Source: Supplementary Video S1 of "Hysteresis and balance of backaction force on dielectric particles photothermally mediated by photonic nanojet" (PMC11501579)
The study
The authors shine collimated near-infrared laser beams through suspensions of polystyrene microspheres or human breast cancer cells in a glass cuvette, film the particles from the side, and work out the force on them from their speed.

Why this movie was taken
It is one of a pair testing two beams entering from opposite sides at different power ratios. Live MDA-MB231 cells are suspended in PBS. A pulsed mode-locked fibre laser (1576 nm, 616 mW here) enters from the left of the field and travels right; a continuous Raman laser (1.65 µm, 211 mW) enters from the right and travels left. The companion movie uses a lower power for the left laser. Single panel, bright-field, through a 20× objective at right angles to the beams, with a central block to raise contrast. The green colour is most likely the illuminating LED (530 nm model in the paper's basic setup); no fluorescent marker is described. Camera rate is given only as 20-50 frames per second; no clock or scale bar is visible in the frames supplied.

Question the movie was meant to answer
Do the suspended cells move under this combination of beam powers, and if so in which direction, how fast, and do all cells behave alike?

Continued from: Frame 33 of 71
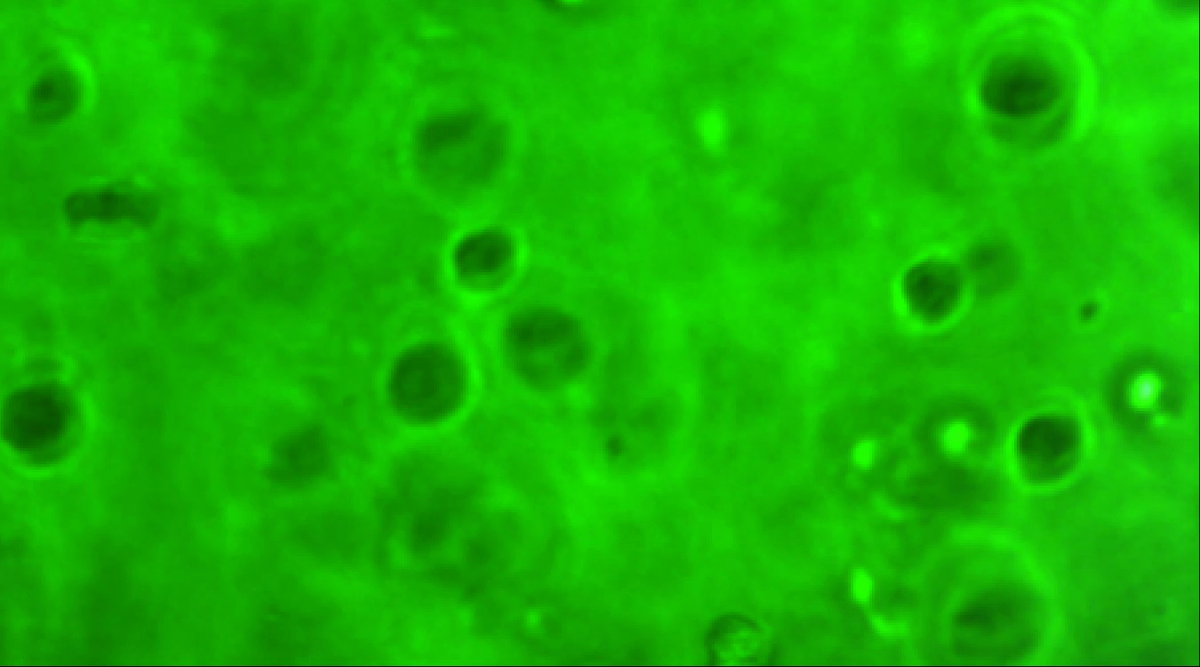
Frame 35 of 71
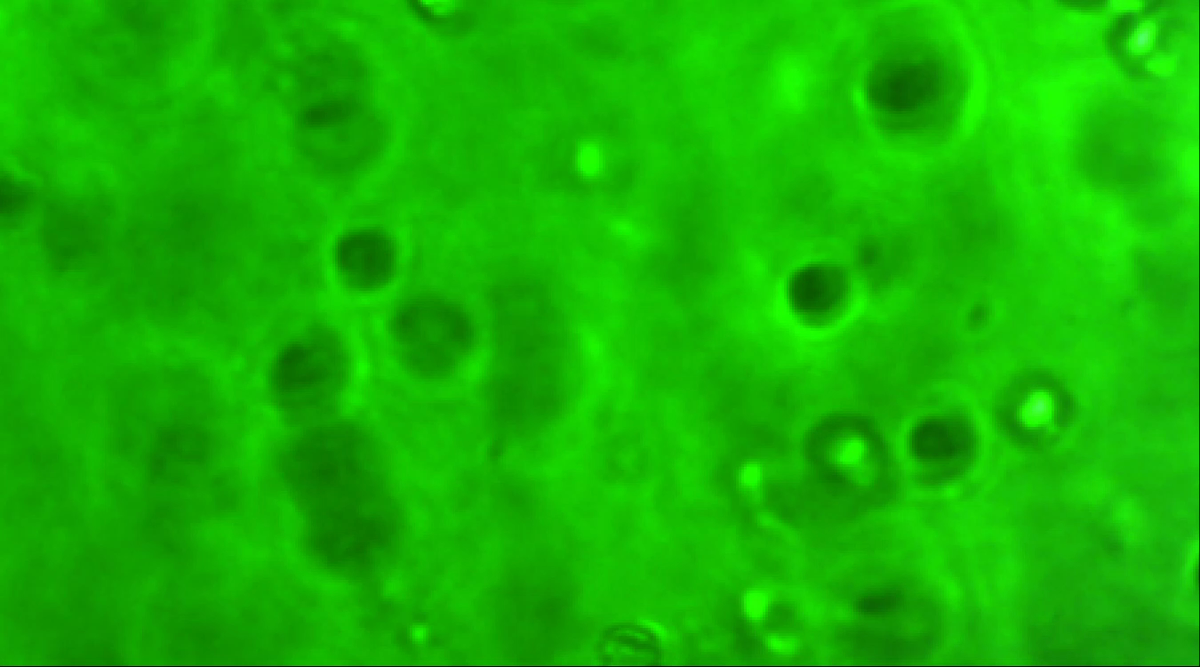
The flow still carries the whole suspension in the Raman beam's direction, about one and a half cell diameters in two near-equal steps, and a tiny speck again keeps pace with the focused cell beside it. The pace along the beams differs by only about 10-15% between cells, whereas vertical motion reverses with depth. Bright-centred bodies sink by roughly a quarter to nearly half a diameter, focused cells stay almost level and blurred discs rise. That suits buffer turning mainly across the beam axis, though what drives it remains unseen.

Downstream, a granular cell that had a sharp rim blurs and rises, again joining those past focus. Upstream, the focused cell stays crisp while its partner fades and its dark centre rises, strengthening the case for overlap at different depths, although a tilting doublet is not excluded. A bright-centred cell gains a darker, clearer rim as it sinks, probably approaching focus. No focused cell shows blebbing or lysis.

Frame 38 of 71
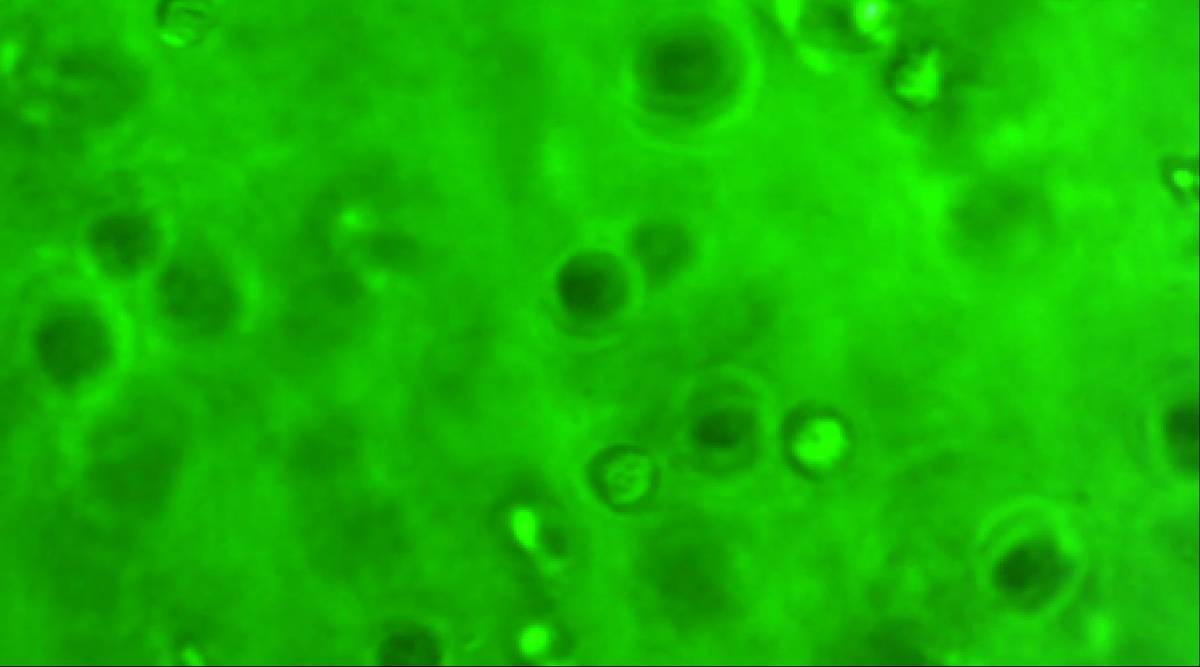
The flow still carries the suspension in the Raman beam's direction, about three and a half cell diameters. One step is twice as long for sinking, rising and level cells alike, and their vertical movement roughly doubles with it. As after frame 13, a skipped frame explains this better than a burst of optical force. Downstream cells remain about 10% faster.

Lower down, two neighbours move in opposite vertical directions: a bright-centred cell sinks about half a diameter while the dark cell beside it rises slightly and develops wide rings. Gravity alone would not lift one as the other falls, so depth-dependent flow remains the better explanation. The cell just downstream resolves from a bright spot to fine granules inside a complete rim as it sinks, showing no blebbing or lysis. The downstream trio rises and blurs.

One upstream body stays angular as it sharpens, so it may be a damaged cell or debris; its viability is unknown.

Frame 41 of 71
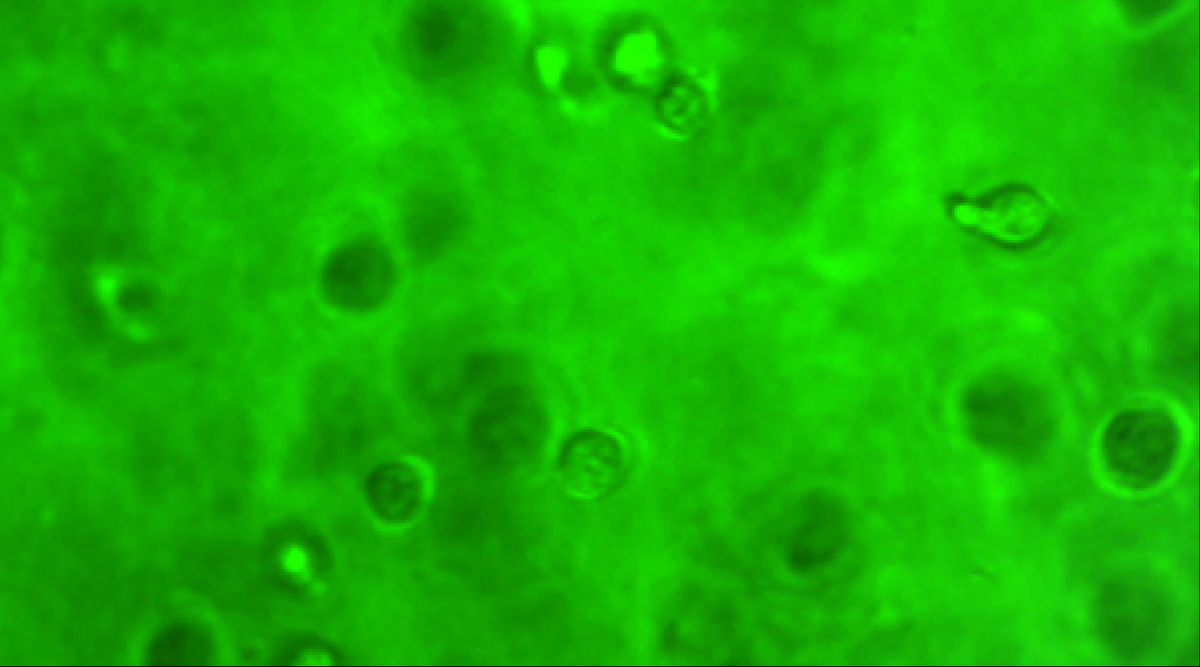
The flow still carries the suspension in the Raman beam's direction, by a little over three cell diameters. The last step is twice as long for every trackable cell, so another skipped frame is likelier than a surge in optical force.

A tadpole-shaped cell has entered upstream, with a rounded, textured body and a narrow neck ending in a bright knob that points along the flow. Its rim is sharp, so the shape is probably real. It could be a leftover adhesion tail, a bleb, or an attached fragment. Its length barely changes and it keeps roughly the common pace, so it is being carried, not crawling.

The central bright-centred cell sinks and resolves into granules inside a complete rim, while the granular cell ahead of it darkens; both match the earlier focus sequence. The angular upstream body also sharpens, into a small, roughly round granular body, so its angularity was probably defocus and debris now seems less likely. It stays close to a sinking bright-centred neighbour, but contact is unproven.

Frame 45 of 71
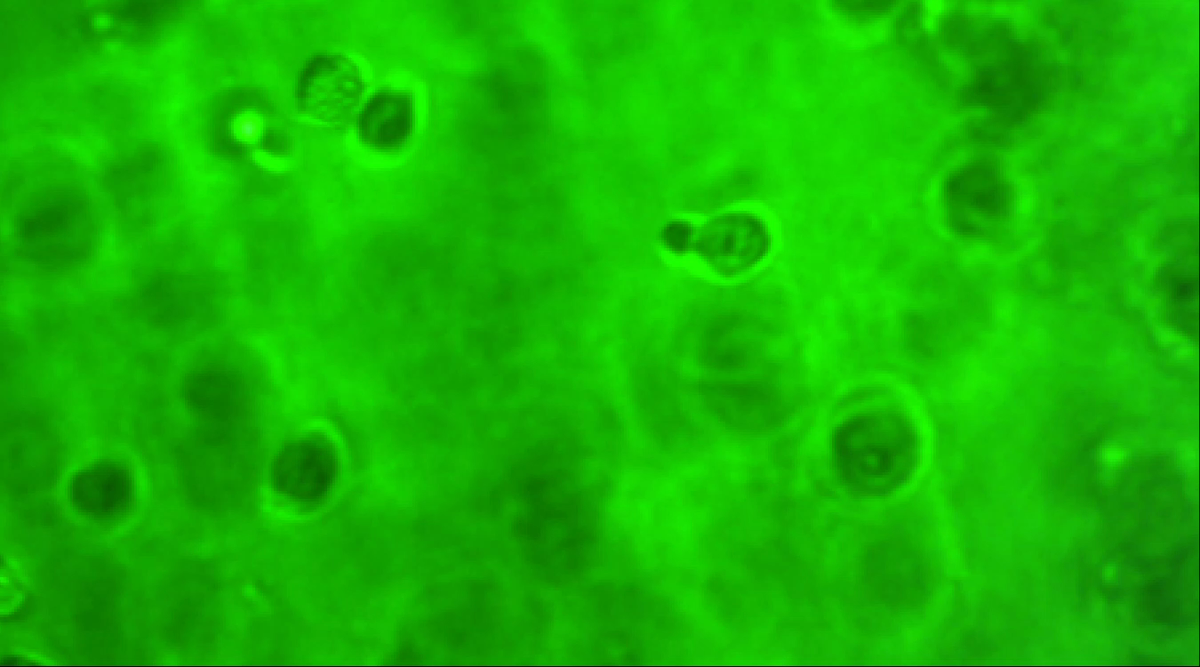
The flow carries the suspension about four cell diameters further in the Raman beam's direction. One step is about twice the others in every cell I can follow, again suggesting a skipped frame. Cells downstream travel some 10-15% faster than those upstream.

The tadpole-shaped cell keeps its knob, its length and its alignment with the flow while sinking less than half a diameter. Knob and body pass through focus almost together, the knob turning from bright to a dark ball, so they lie at similar depth and are probably joined rather than overlapping. A stable bleb or attached small cell or fragment now seems likelier than a thin adhesion tail; active reshaping is not evident.

In the upper pair, the larger cell sinks about twice as far as its partner and resolves into fine granules while the partner darkens. They remain close, so depth-graded flow past each other or a turning doublet could explain this. Ragged dark masses entering upstream may be clumps or debris.

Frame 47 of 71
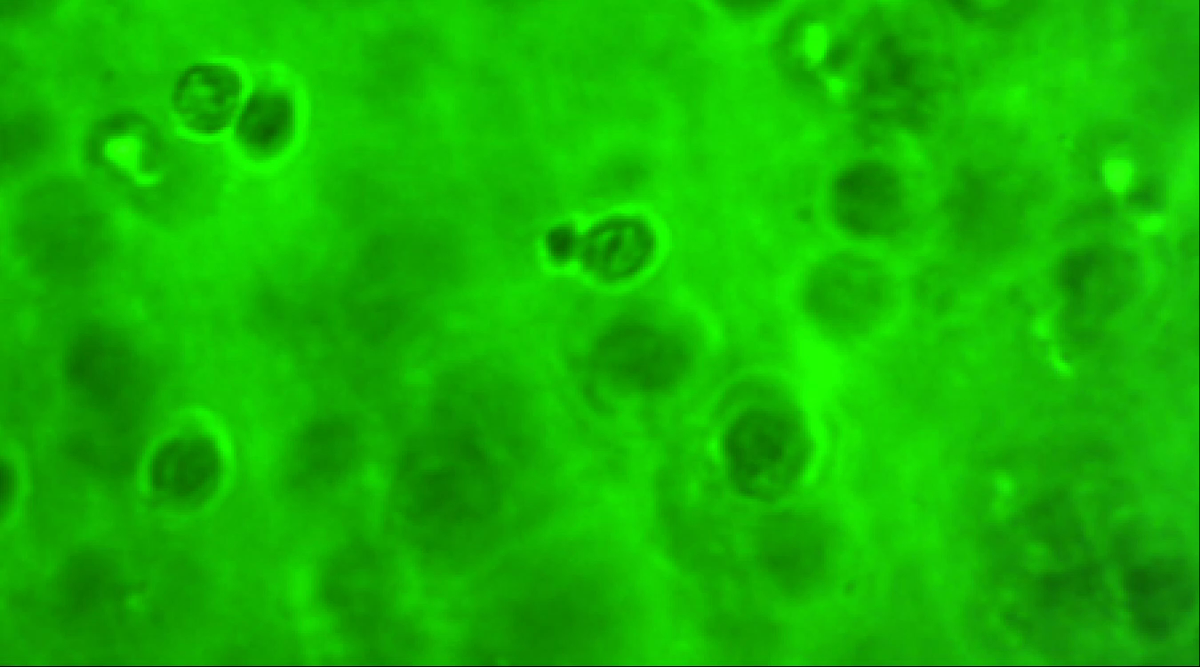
The flow still carries the suspension in the Raman beam's direction, by about one and a half cell diameters in two near-equal steps, with downstream cells about 10% faster. Bright-centred bodies sink by about a quarter of a diameter, while a pale disc behind the tadpole-shaped cell rises, so the depth-graded vertical flow persists.

In the upper pair, the larger cell sinks slightly while its darker partner stays level. Their spacing hardly changes as the line between them turns toward horizontal, which suits a touching doublet turned by shear, though passing at different depths is not excluded. The tadpole-shaped cell keeps its knob-to-body distance and its alignment, strengthening a stable attachment over an active protrusion.

One ragged upstream mass resolves into a roundish disc with a curved bright fringe, so it may be a cell overlapped by a fragment rather than pure debris; the others remain unresolved. The large granular cell loses its bright centre but not its outline, matching a focus change rather than lysis.

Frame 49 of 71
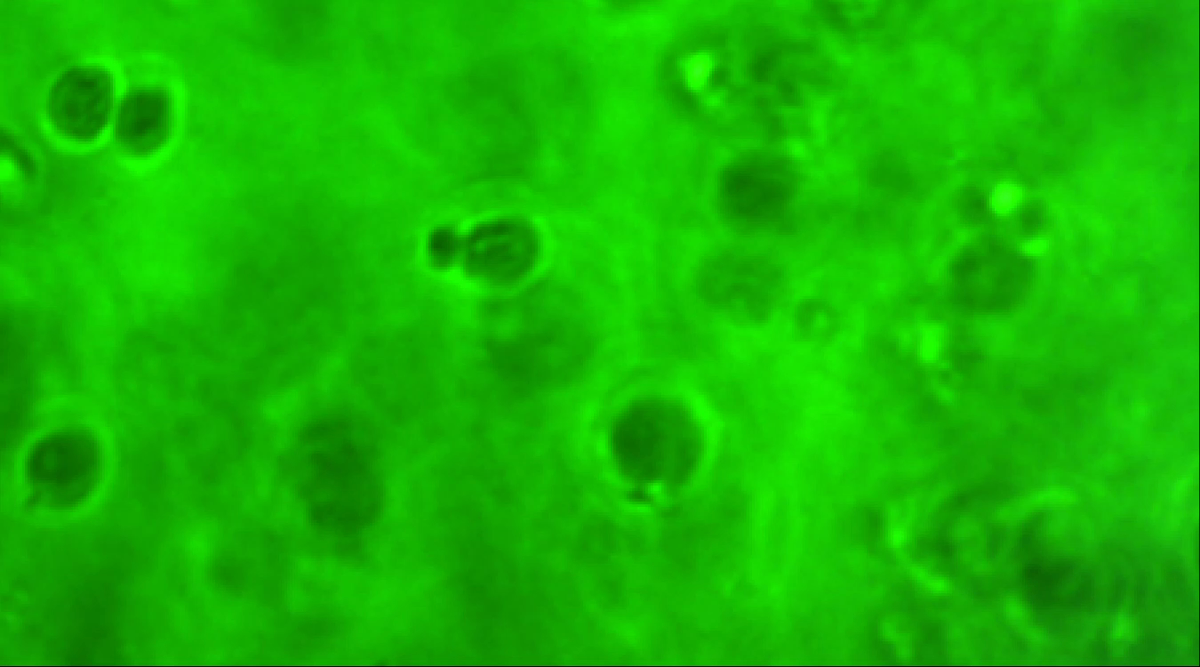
The buffer keeps carrying the suspension in the Raman beam's direction, about one and a half cell diameters in two near-equal steps. Downstream cells are still roughly 10% faster than most of those upstream, and no surge points to an added optical push. Bright-centred bodies sink by about a quarter to a third of a diameter while blurred discs rise slightly, so the depth-graded flow persists.

The large granular cell darkens, gains a clean bright rim and edges upward, as others did after crossing focus. A small dark-and-bright body emerges at its lower edge, moving downward relative to it while keeping pace along the flow. It is probably a fragment at another depth being uncovered as the cell rises; a new bleb is possible but less likely.

The upper pair keeps its centre-to-centre spacing while turning further toward horizontal, which strengthens the case for a touching doublet rotated by shear. The tadpole-shaped cell also holds its knob spacing and alignment. No clear lysis is visible.

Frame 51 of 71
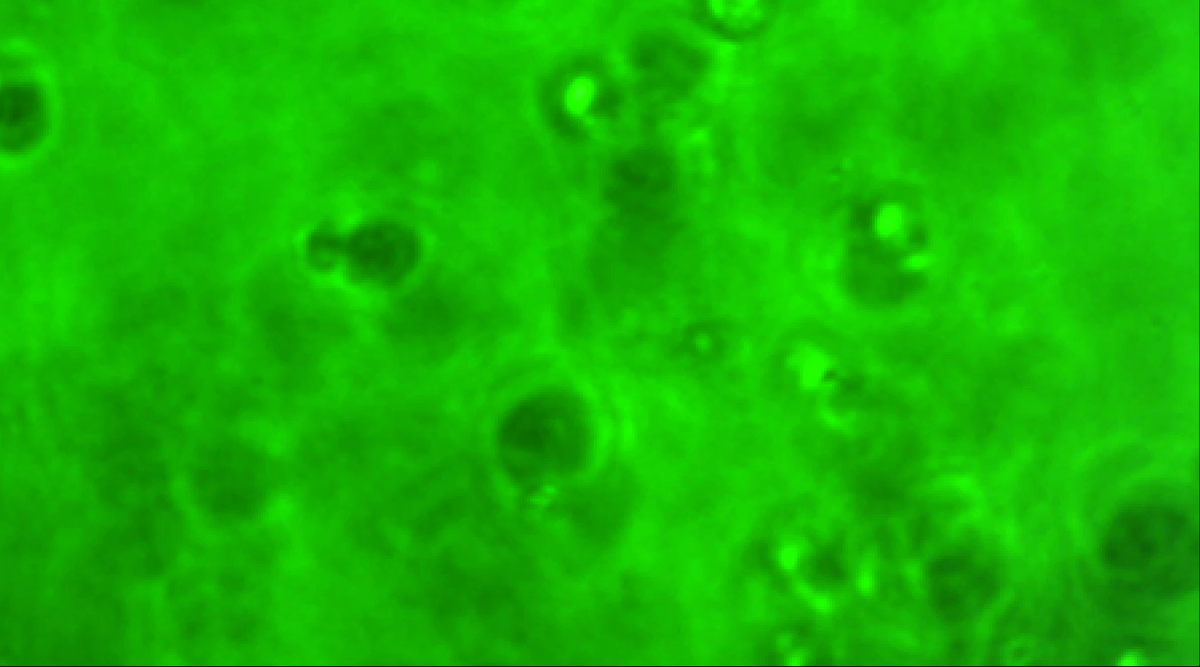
The flow keeps carrying the suspension in the Raman beam's direction, about one and a half cell diameters in two near-equal steps, with no sign of an added optical push. Bright-centred bodies sink by about a third of a diameter, while the blurred discs near mid-field rise, so the depth-graded circulation persists.

The large granular cell rises slightly and develops wider rings, while the small body at its lower edge stays nearly level. The gap between them widens, favouring a separate fragment at another depth over a bleb. Upstream, a bright body likewise sinks onto the disc below it, which barely moves vertically, supporting overlap there rather than one damaged cell.

The tadpole-shaped cell behaves differently: knob and body blur together, stay nearly level and hold their spacing, so they are probably joined. One ragged mass lower down resolves into a roundish body with bright edge patches, more like a cell with adjoining fragments than a clump; its viability is unknown. The upper pair remains in contact as it begins leaving the field.

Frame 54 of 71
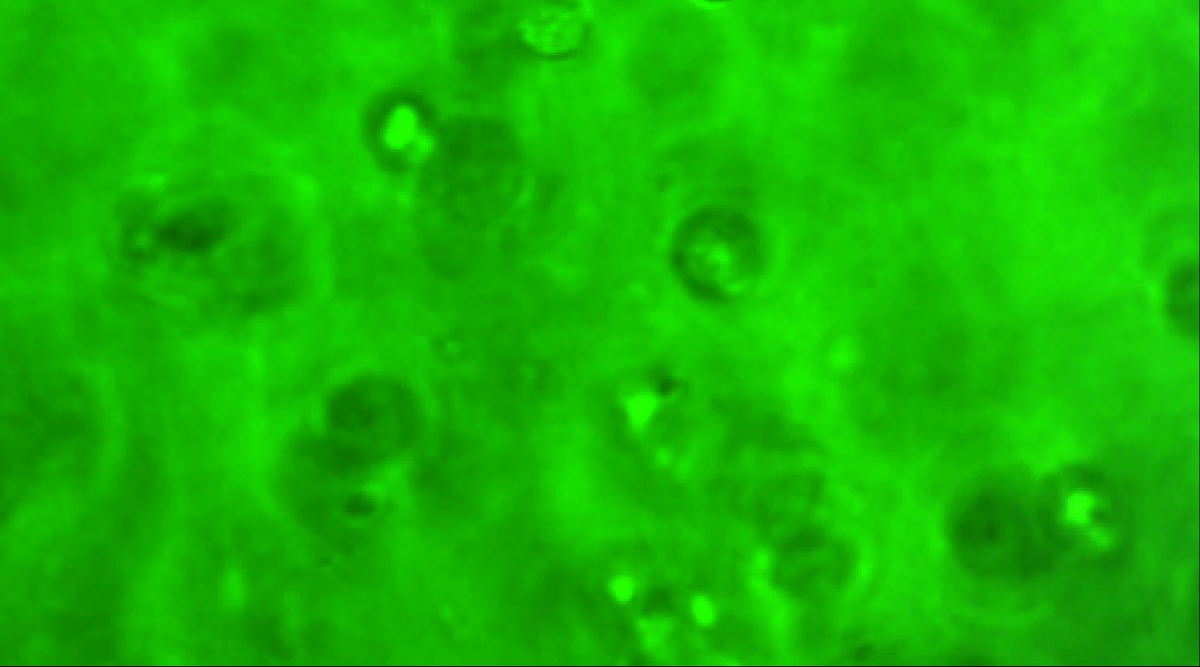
The buffer keeps carrying the suspension in the Raman beam's direction, about two and a half cell diameters in three near-equal steps. A speck far smaller than a cell matches nearby cells within about a tenth, so flow remains a better explanation than a size-dependent optical push. Bright-centred bodies sink by about a third of a diameter or more, while blurred discs rise slightly.

The tadpole-shaped cell, nearly level before, now rises as it blurs, like round cells past focus. Its knob can no longer be measured cleanly, partly because a broad defocused disc overlaps it; the blur gives no evidence of retraction. The large granular cell also rises and fades while the small body beneath it stays almost level, so their gap widens further, weakening the bleb idea.

Upstream, the bright body has sunk until it lies directly over the disc, and together they pass for one round, granular cell with a complete rim. Two bodies in line at different depths explain this best: the bright body was clearly above the disc before, and the rim is wide for it, so it probably belongs to the disc. No clear lysis is visible.

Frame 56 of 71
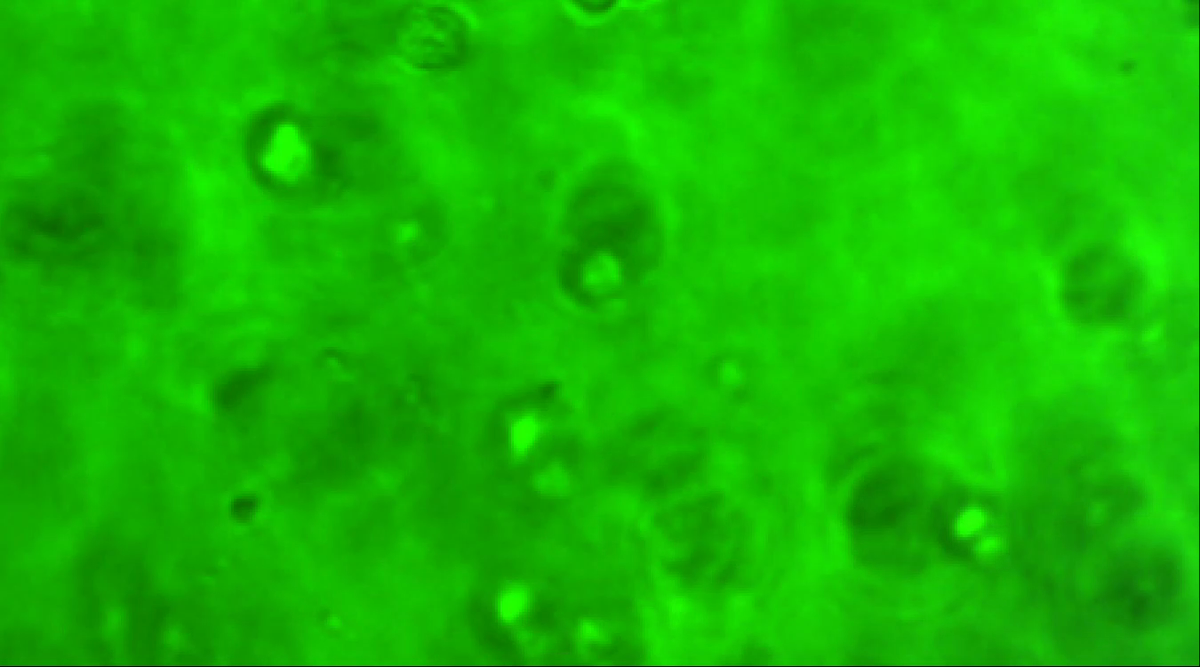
The flow keeps carrying the suspension in the Raman beam's direction, a little over one and a half cell diameters in two near-equal steps, and a tiny speck matches nearby cells to within a few percent. Bright-centred bodies sink by roughly a fifth to a third of a diameter while blurred discs rise, so the depth-graded circulation continues.

The apparently single granular cell near mid-field now separates into a small bright-centred body below and a dark disc above, confirming that the two were in line and are passing each other at different depths. Blebbing or division would not explain a body that first came down onto the disc and then left its lower side.

Downstream, the large granular cell fades further while the small body beneath it stays level and compact, with a wider gap, so a bleb now looks very unlikely. The granular cell near the upper edge gains a complete, sharper rim as it sinks slightly, with no sign of lysis.

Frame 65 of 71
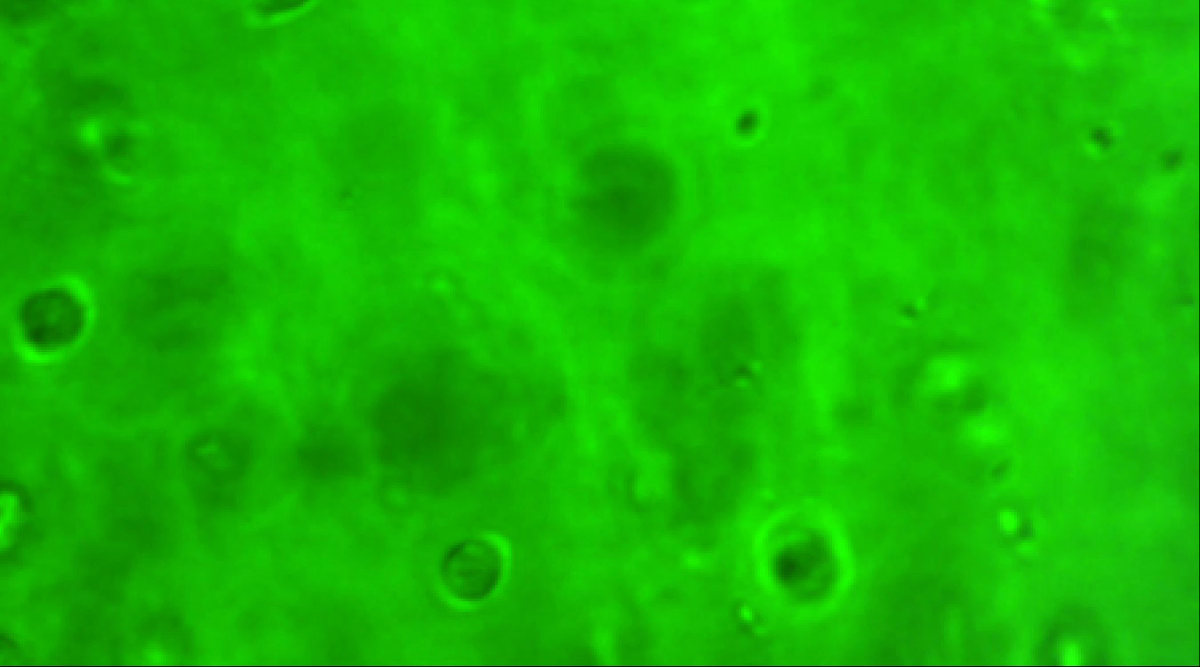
The flow still carries the suspension in the Raman beam's direction, about eight cell diameters further. Every trackable cell takes one double step after frame 58 and then none at all, because frame 60 repeats frame 59; the average pace is unchanged, so this is uneven frame timing rather than an optical surge followed by a stop. A tiny dark speck matches focused cells within a few percent.

This longer stretch shows the vertical gradient acting on neighbours. Near the entry side, a bright-centred cell overlapped a dark disc. The bright one sinks just over half a diameter, slowing as it resolves into granules inside a complete rim, while the disc rises more than a diameter and blurs. They were therefore at different depths, not attached. The mid-field pair parts likewise: its lower body, previously unresolved, proves to be a round granular cell.

A newly arrived dark cell stays nearly level as its bright rim widens, as expected just past focus. One many-lobed body sinks without resolving into a round cell; it may be a clump or damaged cell.

